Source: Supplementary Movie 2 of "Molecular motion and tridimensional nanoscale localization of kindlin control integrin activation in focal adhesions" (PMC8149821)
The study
The authors track single proteins in living mouse embryonic fibroblasts spread on fibronectin, to learn how the integrin regulators kindlin and talin reach integrins in focal adhesions (FAs).

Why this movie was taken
It shows kindlin-2-ΔPH, a kindlin-2 lacking its Pleckstrin Homology (PH) domain, tagged with mEos2 and expressed in fibroblasts that also have their own kindlin. A 405 nm laser photoconverts a few mEos2 molecules at a time and a 561 nm laser excites them, so bright spots in the greyscale images are single photoconverted molecules near the coverslip (TIRF illumination). The cell also expresses GFP-paxillin, an FA marker. There is one panel: the file opens with a low-resolution greyscale image, apparently the GFP-paxillin signal, and later shows the single-molecule images with FAs outlined in blue. Imaging was at 50 Hz (20 ms per frame) for about 20 s, played at 0.6x speed, with a clock printed in seconds. Scale bar 1.6 µm.

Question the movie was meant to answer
How do single kindlin-2 molecules without the PH domain behave inside and outside focal adhesions?

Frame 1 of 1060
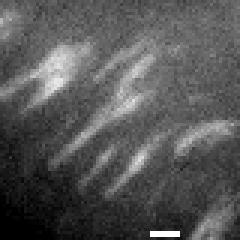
This fibroblast grips fibronectin through focal adhesions: clusters of integrins whose short cytoplasmic tails are linked by adaptor proteins to contractile actin bundles. Earlier work shows that talin and kindlin bind separate sites on the β-integrin tail and together switch integrins on. Talin also links them to actin, while kindlin helps recruit partners such as paxillin. Kindlin's PH domain binds phosphoinositides, so it could hold the protein on the inner membrane leaflet, where it could diffuse in two dimensions until it meets an integrin. Removing that domain asks whether kindlin still reaches the membrane and still becomes immobilised in adhesions, perhaps by arriving directly from the cytosol.

GFP-paxillin, as this image appears to be, shows the adhesions already assembled: elongated plaques about 3 to 8 µm long, some forked or merged, mostly sharing one axis, as expected if stress fibres pull along it. The fainter haze between them is probably cytosolic paxillin, and it fades beyond the plaque tips, probably toward the cell edge. The cell's own kindlin is present, so these adhesions do not depend on the mutant. No single kindlin molecules are visible yet; this picture maps where they could bind, and says nothing about how they move.

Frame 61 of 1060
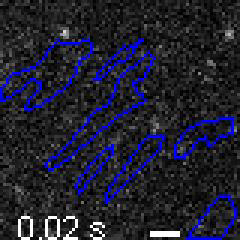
A few photoconverted kindlin-2-ΔPH molecules now come into view near the coverslip, and the clearest ones are outside the adhesions. One compact spot lies just beyond the broad end of the large forked adhesion, another well away from any outlined plaque, and dimmer candidates sit between plaques. No equally clear molecule stands out inside an outline, but with so few molecules converted, one 20 ms exposure cannot show that the mutant avoids adhesions.

A freely diffusing cytosolic protein typically travels most of a micrometre in 20 ms and blurs into the background. The two compact spots, about half a micrometre wide, therefore probably mark molecules held up near the membrane, perhaps by an integrin outside adhesions or by residual lipid contacts through other kindlin domains. Slow membrane diffusion would look similar in a single frame. The paxillin plaques have not dissolved; the view has switched to mEos2, and their outlines remain as a map.

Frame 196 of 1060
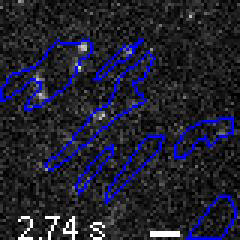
Kindlin-2 without its PH domain does reach focal adhesions, so this domain is not strictly required for entry. At 2.74 s most of the clear molecules lie in or on the border of adhesions, several of them in the large forked one. The lack of clear molecules inside outlines at the start was therefore a sampling effect.

Some molecules are held. One in the lowest adhesion keeps its place from about 0.94 to 2.46 s, an apparent stay of 1.5 s that free diffusion cannot explain, and one at the shoulder of the forked adhesion stays from about 1.30 to 1.94 s. Binding to integrin tails is the likely anchor, though other adhesion proteins could also hold the mutant. Loss of a spot could mean unbinding, bleaching or mEos2 blinking.

Molecules also stop outside adhesions: the ones seen there at 0.90 and 2.26 s each keep their place for a quarter to a third of a second. Capture is therefore not confined to plaques. Whether molecules arrive from the cytosol or along the membrane is not yet resolved.

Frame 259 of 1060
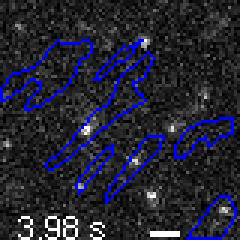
Adhesions again hold kindlin-2 without its PH domain for well over half a second, so stable capture does not strictly need that domain. One molecule appears at the tip of the narrow upper adhesion at about 3.22 s and keeps its place to 3.98 s. Free diffusion would have carried it away, so it is probably anchored, most simply to an integrin tail.

Two other adhesions show a molecule at 3.34 s, none clearly visible at 3.78 s, and one at nearly the same place at 3.98 s. Blinking of a still-bound mEos2 could explain this, as could a second molecule binding the same integrin-rich patch, so visible duration may understate binding time. Not all visits last: a bright spot in the forked adhesion at 3.14 s is gone by 3.34 s.

Outside adhesions, a molecule about a micrometre from any plaque stays put from about 3.26 to 3.66 s, as long as many adhesion visits, and several newcomers are present there at 3.98 s. Capture therefore does not need a paxillin-rich plaque. Their route of arrival remains unresolved.

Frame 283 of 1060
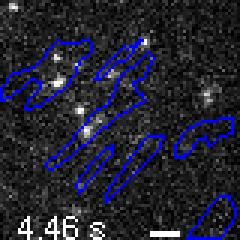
Adhesions keep hold of some kindlin-2-ΔPH molecules while others come and go. The molecule at the tip of the narrow upper adhesion is still there at 4.46 s, stretching its apparent stay to about 1.2 s, and another in the long adhesion beside it holds its place throughout this interval. Both are probably locked to integrin tails, or to partners tied to them. In two other adhesions, molecules that stayed put disappear after about 4.34 and 4.38 s, through release, bleaching or blinking.

Capture also happens outside adhesions again: one molecule just beyond an adhesion's end stays put from about 4.14 to 4.30 s. Integrins outside adhesions are a plausible anchor.

New molecules appear in the large upper adhesion at 4.38 and 4.46 s without a clear approach path. That would fit direct arrival from the cytosol, but photoconversion of an already bound molecule, or fast movement between frames, would look the same.

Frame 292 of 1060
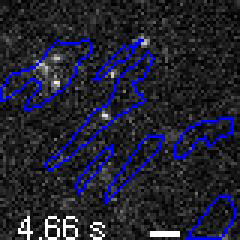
Bound kindlin-2-ΔPH molecules stay fixed until they vanish, as expected for anchoring to integrin tails or their partners. The bright molecule in the long adhesion keeps its place to 4.62 s and is gone by 4.66 s, with no visible departure path. Release into the cytosol, where diffusion would blur it, would look like this, but so would bleaching or blinking. The molecule at the tip of the narrow upper adhesion remains, bringing its apparent stay to about 1.4 s.

Elsewhere in the long adhesion, a molecule that is faint at 4.54 s becomes compact by 4.58 s and holds through 4.66 s. That could be capture, though photoconversion of an already bound molecule remains possible.

Outside adhesions, a molecule between the forked and long adhesions stays put from 4.46 to 4.58 s, then disappears, strengthening the case for capture there too. In the forked adhesion, signal beside a steadier molecule changes shape and shifts toward the border by 4.66 s. This may be a loosely held molecule moving, or one replacing another.

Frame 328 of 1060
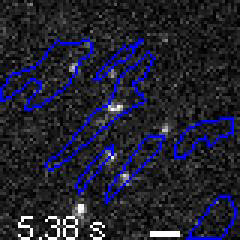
Focal adhesions release or lose sight of their longest-held kindlin-2-ΔPH molecule while capturing others. The one at the tip of the narrow upper adhesion stays until 5.34 s and is gone by 5.38 s, an apparent stay of about 2.1 s. Unbinding or bleaching could end it, but such a long stay shows that firm anchoring, probably to an integrin tail, does not need the PH domain.

The middle of the long adhesion is occupied almost without a break from about 4.7 s, dimming near 5.14 s and showing a close pair at 5.22 and 5.38 s. A bound molecule that flickers, with neighbours arriving beside it, fits best; a cluster of available integrins would favour this.

Outside the outlines, a molecule just beside the lower part of the narrow upper adhesion has kept its place since 4.46 s and is still there at 5.38 s, although it is close enough to be held at the plaque's faint edge. Farther out, one between the forked and long adhesions stays from 4.74 to about 5.02 s. Capture beyond a plaque can thus be short or long. The bright new molecule beyond a small lower adhesion appears only late in the interval, so its route remains unknown.

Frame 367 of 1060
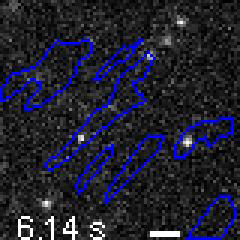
Focal adhesions keep capturing kindlin-2-ΔPH for very different lengths of time. In the curved adhesion, a molecule that is dim at 5.50 s and bright by 5.62 s holds its place through 6.14 s, and is probably anchored to an integrin tail or a partner. Two molecules in the forked adhesion at 5.86 s, by contrast, are both gone by 6.02 s. The molecule beside the narrow upper adhesion lasts until 5.66 s, an apparent stay of 1.2 s.

Some sites flicker. The upper tip of the long adhesion shows a molecule at 5.50 and 5.62 s, none clearly at 5.74 s, and one in the same place at 6.02 and 6.14 s. Blinking of one bound molecule or rebinding at an integrin-rich patch would both fit. Its middle dims repeatedly but rarely stays dark for more than a tenth of a second, which more simply suggests a molecule that remains bound while blinking.

Outside adhesions, one molecule beyond that tip stays put from 6.02 to 6.14 s, while fainter signal beside it shifts by about half a micrometre. This could be membrane diffusion surviving without the PH domain, but two different molecules would look the same.

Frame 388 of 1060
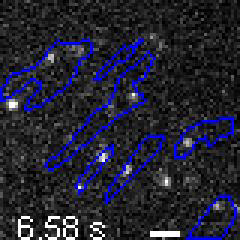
Focal adhesions now hold several kindlin-2-ΔPH molecules at once. The one in the curved adhesion is still in place at 6.58 s, about 1 s after it first showed clearly, so firm anchoring in adhesions recurs without the PH domain. Its brief brightening and broadening at 6.34 s may be a second molecule visiting within the same unresolved spot. Its later dimming does not imply release, since the position is unchanged.

New visits begin elsewhere: one in the lowest adhesion holds from about 6.30 s, and molecules in two neighbouring lower adhesions hold their places from 6.50 to 6.58 s. At the notch of the long adhesion, one is clear at 6.34 and 6.42 s, faint at 6.50 s and back at 6.58 s, most simply blinking while bound. The molecule at that adhesion's upper tip is lost after 6.26 s, whereas the site in its middle goes on flickering in place.

Outside adhesions, one molecule stays put from 6.14 to about 6.26 s and is lost by 6.34 s. Bright newcomers outside appear only around 6.54 s, so neither their binding time nor their route can be judged.

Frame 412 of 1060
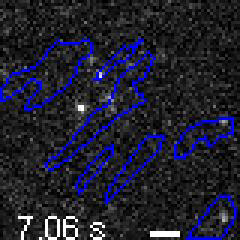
Kindlin-2-ΔPH turns over quickly outside focal adhesions in this interval, while several adhesions hold it longer. Both bright newcomers outside at 6.58 s are gone by 6.66 s, and later ones beside the forked and curved adhesions are also fleeting. Outside visits have lasted longer earlier in the movie, so these few molecules do not show that capture there is generally weaker.

In the curved adhesion, the long-held molecule stays until 6.82 s and is gone by 6.90 s, an apparent stay of about 1.3 s, while another holds at the opposite end from 6.82 to 7.06 s. The narrowing of the long adhesion still shows flickering signal in one place, probably from blinking or rebinding at an integrin-rich site. Not every adhesion visit lasts: both molecules in the forked adhesion vanish by 6.66 s.

Between two lower adhesions, compact signal stays in one place at 6.74 and 6.78 s, and at 6.82 s lies roughly 0.7 µm away. A single jump after standing still fits two separate arrivals from the cytosol at least as well as one molecule diffusing along the membrane.

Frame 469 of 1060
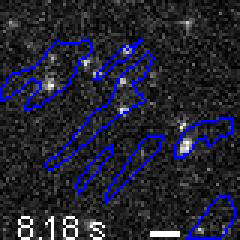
A site outside the adhesions now holds or recaptures kindlin-2-ΔPH, so capture there is not always fleeting. Between the forked and long adhesions, a molecule at 7.06 and 7.22 s is missing at 7.42 and 7.62 s, returns to the same place at 7.78 s and is gone by 7.98 s. One blinking molecule anchored to an integrin would explain this, as would successive binding at a small integrin cluster too sparse in paxillin to be outlined.

Adhesions still retain the mutant: one molecule just inside the forked adhesion's border stays put from about 7.42 to 7.98 s, and the narrow upper adhesion holds another from 7.98 to 8.18 s. The curved adhesion's bright, broad signal at 8.18 s probably comes from more than one molecule.

Just outside the forked adhesion's notch, signal steady at 7.62 and 7.78 s lies about a quarter micrometre away at 7.98 and 8.18 s. Movement between binding sites or replacement by a second molecule would both fit.

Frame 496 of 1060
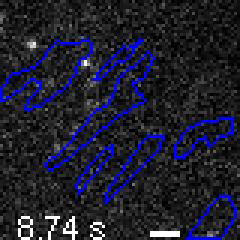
Focal adhesions lose sight of nearly all their kindlin-2-ΔPH by 8.74 s, leaving two clear molecules, one at an adhesion border and one outside. Earlier visits end at different times: in the upper part of the narrow adhesion and along the long adhesion's border by 8.34 s, inside the forked adhesion by 8.54 s, and at the narrow adhesion's lower tip and in the curved adhesion only around 8.6 s. The lower-tip molecule had been there for about half a second. Staggered losses fit independent unbinding or bleaching, with few new molecules photoconverted, so this lull does not mean the binding sites have gone.

The long adhesion shows a molecule again at 8.62 s, about a quarter micrometre from the earlier border site. Blinking or rebinding could explain that.

At the forked adhesion's notch, signal now holds its new position from 7.98 to 8.74 s, so continuous drift is unlikely. Outside adhesions, one molecule stays put from 8.46 to 8.62 s and another from 8.46 to at least 8.74 s. Capture there therefore needs neither a mature adhesion nor the PH domain; integrins are probable anchors.

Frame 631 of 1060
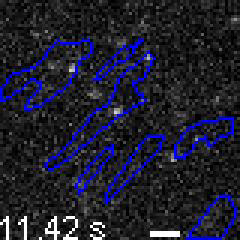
Focal adhesions pick up kindlin-2-ΔPH again after the lull, confirming that their binding sites had not gone. At 10.06 s about eight compact molecules are visible, inside adhesions, at their borders and outside. None clearly holds its place to 10.50 s, so many visits probably end within a second, through unbinding, bleaching or blinking.

Certain places recur. Just inside the forked adhesion's border, a molecule is held without a break from 9.62 to 10.06 s; the place is then dark for more than a second until one returns near it at about 11.38 s. The notch site just outside, empty at 9.18 and 9.62 s, is occupied again from about 10.02 to 10.46 s. Rebinding at integrin-rich patches or blinking of a bound molecule would both fit. The long adhesion's upper tip also shows a molecule at 10.98 and 11.42 s.

Beside the lower part of that adhesion, but outside its outline, the molecule faintly present at 8.74 s keeps its place until 9.30 s, about 0.7 s in all, and signal returns there briefly near 9.6 s. That is prolonged capture, again without the PH domain, at or just beyond the edge of a plaque.

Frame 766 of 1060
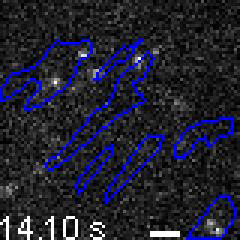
Focal adhesions again hold kindlin-2-ΔPH for around a second while most other visits are short. In the forked adhesion, a molecule just inside the border keeps its place from about 12.58 to 13.70 s, an apparent stay of 1.1 s that fits anchoring to an integrin tail or a partner. By 13.94 s that place is empty and a molecule sits about half a micrometre deeper in the plaque, where it remains at 14.10 s. It may have been released and recaptured nearby, but an independent arrival is equally possible. The narrow upper adhesion holds another at its lower tip without a break from about 13.22 s to 14.10 s, so two adhesions retain the mutant for long periods at overlapping times.

The forked adhesion's recurrent border site, lit from 11.38 to about 11.82 s, is dark and then lit again from 12.18 to 12.42 s, most simply by rebinding or blinking. The lowest adhesion gains two molecules by 14.10 s.

Outside adhesions, many molecules are brief, but one near the forked adhesion's notch stays from about 12.30 to 12.70 s and one well away from any plaque from 12.98 to 13.46 s. A place beside a small lower adhesion shows a molecule at 11.86 s and again at 13.22 s, so recurrent capture is possible there too. How any of them arrived remains unresolved.

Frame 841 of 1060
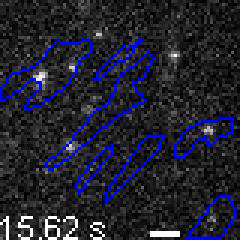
Adhesions and the membrane between them both keep capturing kindlin-2-ΔPH. In the forked adhesion, the deeper molecule stays within about a quarter of a micrometre from 14.10 to 14.62 s and is gone by 14.86 s, so it was probably anchored there rather than passing through.

One place on the lower border of the long adhesion shows signal at 14.38, 14.86 and 15.14 s, then close by at 15.62 s. The lower tip of the narrow upper adhesion, occupied at 14.10 s, lights up again at 15.14 s. Rebinding at integrin-rich patches or blinking of bound molecules would explain both.

Far from any outlined adhesion, signal keeps one place from 14.10 to 14.86 s, about as long as many adhesion visits. Another molecule beside the curved adhesion is present at 14.86 and 15.14 s. Anchoring outside adhesions, plausibly to integrins, therefore need not be brief. New molecules in the forked and curved adhesions at 15.62 s appear without a visible approach, leaving their route unresolved.

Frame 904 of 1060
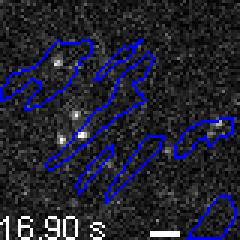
Focal adhesions keep capturing and losing kindlin-2-ΔPH, and certain sites get reused. In the forked adhesion, where its arms meet, the bright molecule at 15.62 s is gone by 15.82 s, but signal returns and holds one place at 16.26, 16.46 and 16.66 s, then vanishes by 16.90 s. That stay of at least 0.4 s fits anchoring to an integrin tail or partner; the earlier signal could be the same molecule blinking or a different one binding there. The long adhesion's lower border also shows weak, intermittent signal to 16.66 s.

Outside adhesions, a molecule in the gap between the narrow upper and long adhesions stays put from 16.26 to 16.46 s. A site well away from any plaque, occupied at 15.62 s, lights up again at 16.66 s. Brief capture and reuse therefore occur without a paxillin-rich plaque or the PH domain, perhaps at sparse integrins.

By 16.90 s three bright molecules cluster around the lower long adhesion, one inside and two outside. None is clearly there at 16.66 s, so their route stays unresolved.

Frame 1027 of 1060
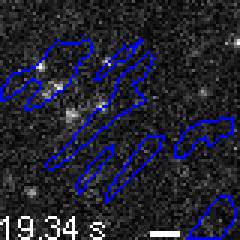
Focal adhesions continue to capture kindlin-2-ΔPH, and the membrane between them does too. One molecule in the forked adhesion's side arm keeps its place from about 17.46 to 18.14 s and is gone by 18.50 s, which fits anchoring to an integrin tail or partner. The edge of the narrow upper adhesion is occupied at 18.50 s, empty at 18.94 s and occupied again at 19.34 s, through rebinding or blinking.

Of the three molecules clustered at 16.90 s, the one inside the long adhesion is gone by 17.30 s, while signal remains close to both outside positions, so adhesions do not always hold the mutant longer. By 19.34 s, broad signal returns about a quarter micrometre from one of these outside sites, perhaps from a mobile molecule or two overlapping ones. Below the long adhesion's lower end, another outside molecule appears at about 18.90 s and is still followed at 19.34 s. It wanders over a few tenths of a micrometre, less tightly fixed than the molecules held in plaques.

At 18.94 s few molecules show in adhesions, yet several do by 19.34 s, probably through new photoconversion and chance arrivals. The PH domain is thus not essential for capture, but judging whether its loss weakens recruitment needs comparison with full-length kindlin.

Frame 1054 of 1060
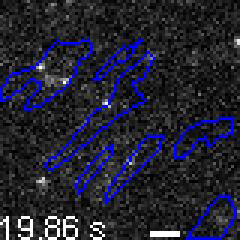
Outside the adhesions, one kindlin-2-ΔPH molecule moves along the membrane, the clearest sign so far that some lateral movement survives without the PH domain. Below the long adhesion's lower end, the molecule seen since 18.90 s can be followed every 40 ms to 19.86 s, so replacement by a second molecule is unlikely. Between 19.34 and 19.86 s it shifts about 0.8 µm, toward the lower adhesions. Over the whole track its mean squared displacement grows roughly in proportion to time, as for diffusion at about 0.1 µm² per second, whereas the molecule long held at the tip of the narrow adhesion showed almost no growth. This is far slower than cytosolic diffusion, and could be a molecule riding on a mobile integrin or held by weak lipid contacts through its remaining domains. Earlier work finds membrane binding by kindlin's F0 domain and F1 loop (PMC4839668). It enters no adhesion, so lateral delivery is not shown.

Adhesions meanwhile hold others still. A molecule at the forked adhesion's shoulder keeps its place throughout, and one on the long adhesion's border does from 19.54 s, probably anchored to integrin tails or partners. A molecule inside the long adhesion's notch and another just outside its lower border, both visible at 19.54 and 19.62 s, are gone by 19.70 s, so short visits occur on both sides.

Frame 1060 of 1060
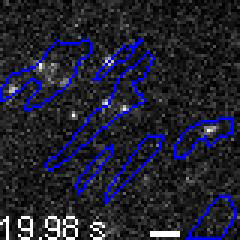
Focal adhesions capture several kindlin-2-ΔPH molecules in the last 0.12 s, while molecules outside leave or go dark. Molecules appear by 19.90 s in the forked adhesion's side arm and at the long adhesion's lower border, and by 19.94 s in the narrow upper adhesion. All three keep their places to 19.98 s, probably on integrin tails or partners. None shows a track leading in from outside, which fits arrival from the cytosol, though photoconversion of already bound molecules would look the same.

The forked adhesion's shoulder molecule reaches an apparent stay of about 0.6 s. A visit in the lowest adhesion, by contrast, ends by 19.94 s.

The creeping molecule outside is lost by 19.90 s without entering an adhesion, so its lateral movement delivered nothing visible. Another outside molecule is new at 19.98 s.

Overall, kindlin-2 without its PH domain can still be immobilised inside and outside adhesions. Whether the loss reduces membrane diffusion or recruitment needs tracked comparison with full-length kindlin.

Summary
Focal adhesions link fibronectin-bound integrins to contractile actin, and kindlin helps switch those integrins on. GFP-paxillin, apparently shown in the opening image, marks the assembled plaques; the movie then follows sparse photoconverted kindlin-2-ΔPH molecules over this fixed map. Clear molecules first stand out beyond plaques, but by 2.74 s most lie in or on the border of adhesions. Binding times vary widely: one molecule in the lowest adhesion stays for 1.5 s (0.94 to 2.46 s), one at the tip of the narrow upper adhesion for about 2.1 s (3.22 to 5.34 s), one in the curved adhesion for about 1.3 s until 6.82 s, while the typical visit lasts about a quarter of a second. Molecules also stop outside adhesions, for example from 14.10 to 14.90 s far from any plaque. Signal thins by 8.74 s and recovers by 10.06 s, probably through chance photoconversion and loss. Binding then continues on both sides to 19.98 s. The likely anchor is the integrin tail, directly or through partners, possibly including the cell's own kindlin.

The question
Largely answered for movement, not for route. Nearly all visible kindlin-2-ΔPH molecules stand still, inside adhesions (frames 196 to 328 and 766) and outside them (frames 259, 496 and 841), so the domain is not strictly required for capture in either place. Visits inside and outside have similar typical lengths (median about 0.24 and 0.20 s), though the very longest are mostly in or at adhesions. One outside molecule clearly moves along the membrane (frame 1054), and it enters no adhesion.

Comparison with the paper's other movies shows what is lost. Outside adhesions, steps of 0.16 to 0.48 µm in 40 ms make up about 5% of linked steps for ΔPH, 22% for full-length kindlin-2, and 38% when a CAAX membrane anchor is added back to ΔPH. Inside adhesions the shares are about 4, 5 and 13%, with too few full-length molecules to compare firmly. The PH domain therefore appears to support membrane diffusion rather than capture itself. Its loss also removes a paxillin-binding site (PMC4749545), but a lipid anchor restores movement, which points to membrane attachment. These are single cells, and fast molecules may blur out of sight.

Adhesion visits begin without an excess of nearby molecules just beforehand, which fits arrival from the cytosol. Photoconversion of bound molecules and very fast approach prevent proof. Bleaching and blinking obscure true binding times.

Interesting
First, adhesion sites are reused. Inside adhesions, pairs of separate visits at the same place are about 1.6 to 2.4 times as common as random placement in the same plaques predicts, and the excess shrinks but persists for visits more than 5 s apart. This could mean integrin-rich nanoclusters. Confidence is moderate for reuse and low for the cause, because photoconverted mEos2 can switch off and on again (PMC6260607). Test it with fixed mEos2 controls and integrin super-resolution imaging.

Second, the mutant pauses where paxillin is too sparse to be outlined, as from 3.26 to 3.66 s and 14.10 to 14.90 s. It may bind isolated integrins or small nascent clusters. Confidence in the pausing is high, in the anchor low. Test it with an added integrin-binding mutation, in kindlin-null cells to exclude help from endogenous kindlin, and with two-colour integrin tracking.

Third, one outside molecule moves from 18.90 to 19.86 s at about 0.1 µm² per second, perhaps carried by a mobile integrin or held by residual lipid contacts, since kindlin's F0 domain and F1 loop also bind membranes (PMC4839668). Confidence that one molecule moved is fairly high, because it is visible every 40 ms; confidence in the cause is low. Test it with integrin-binding or other lipid-binding mutations.

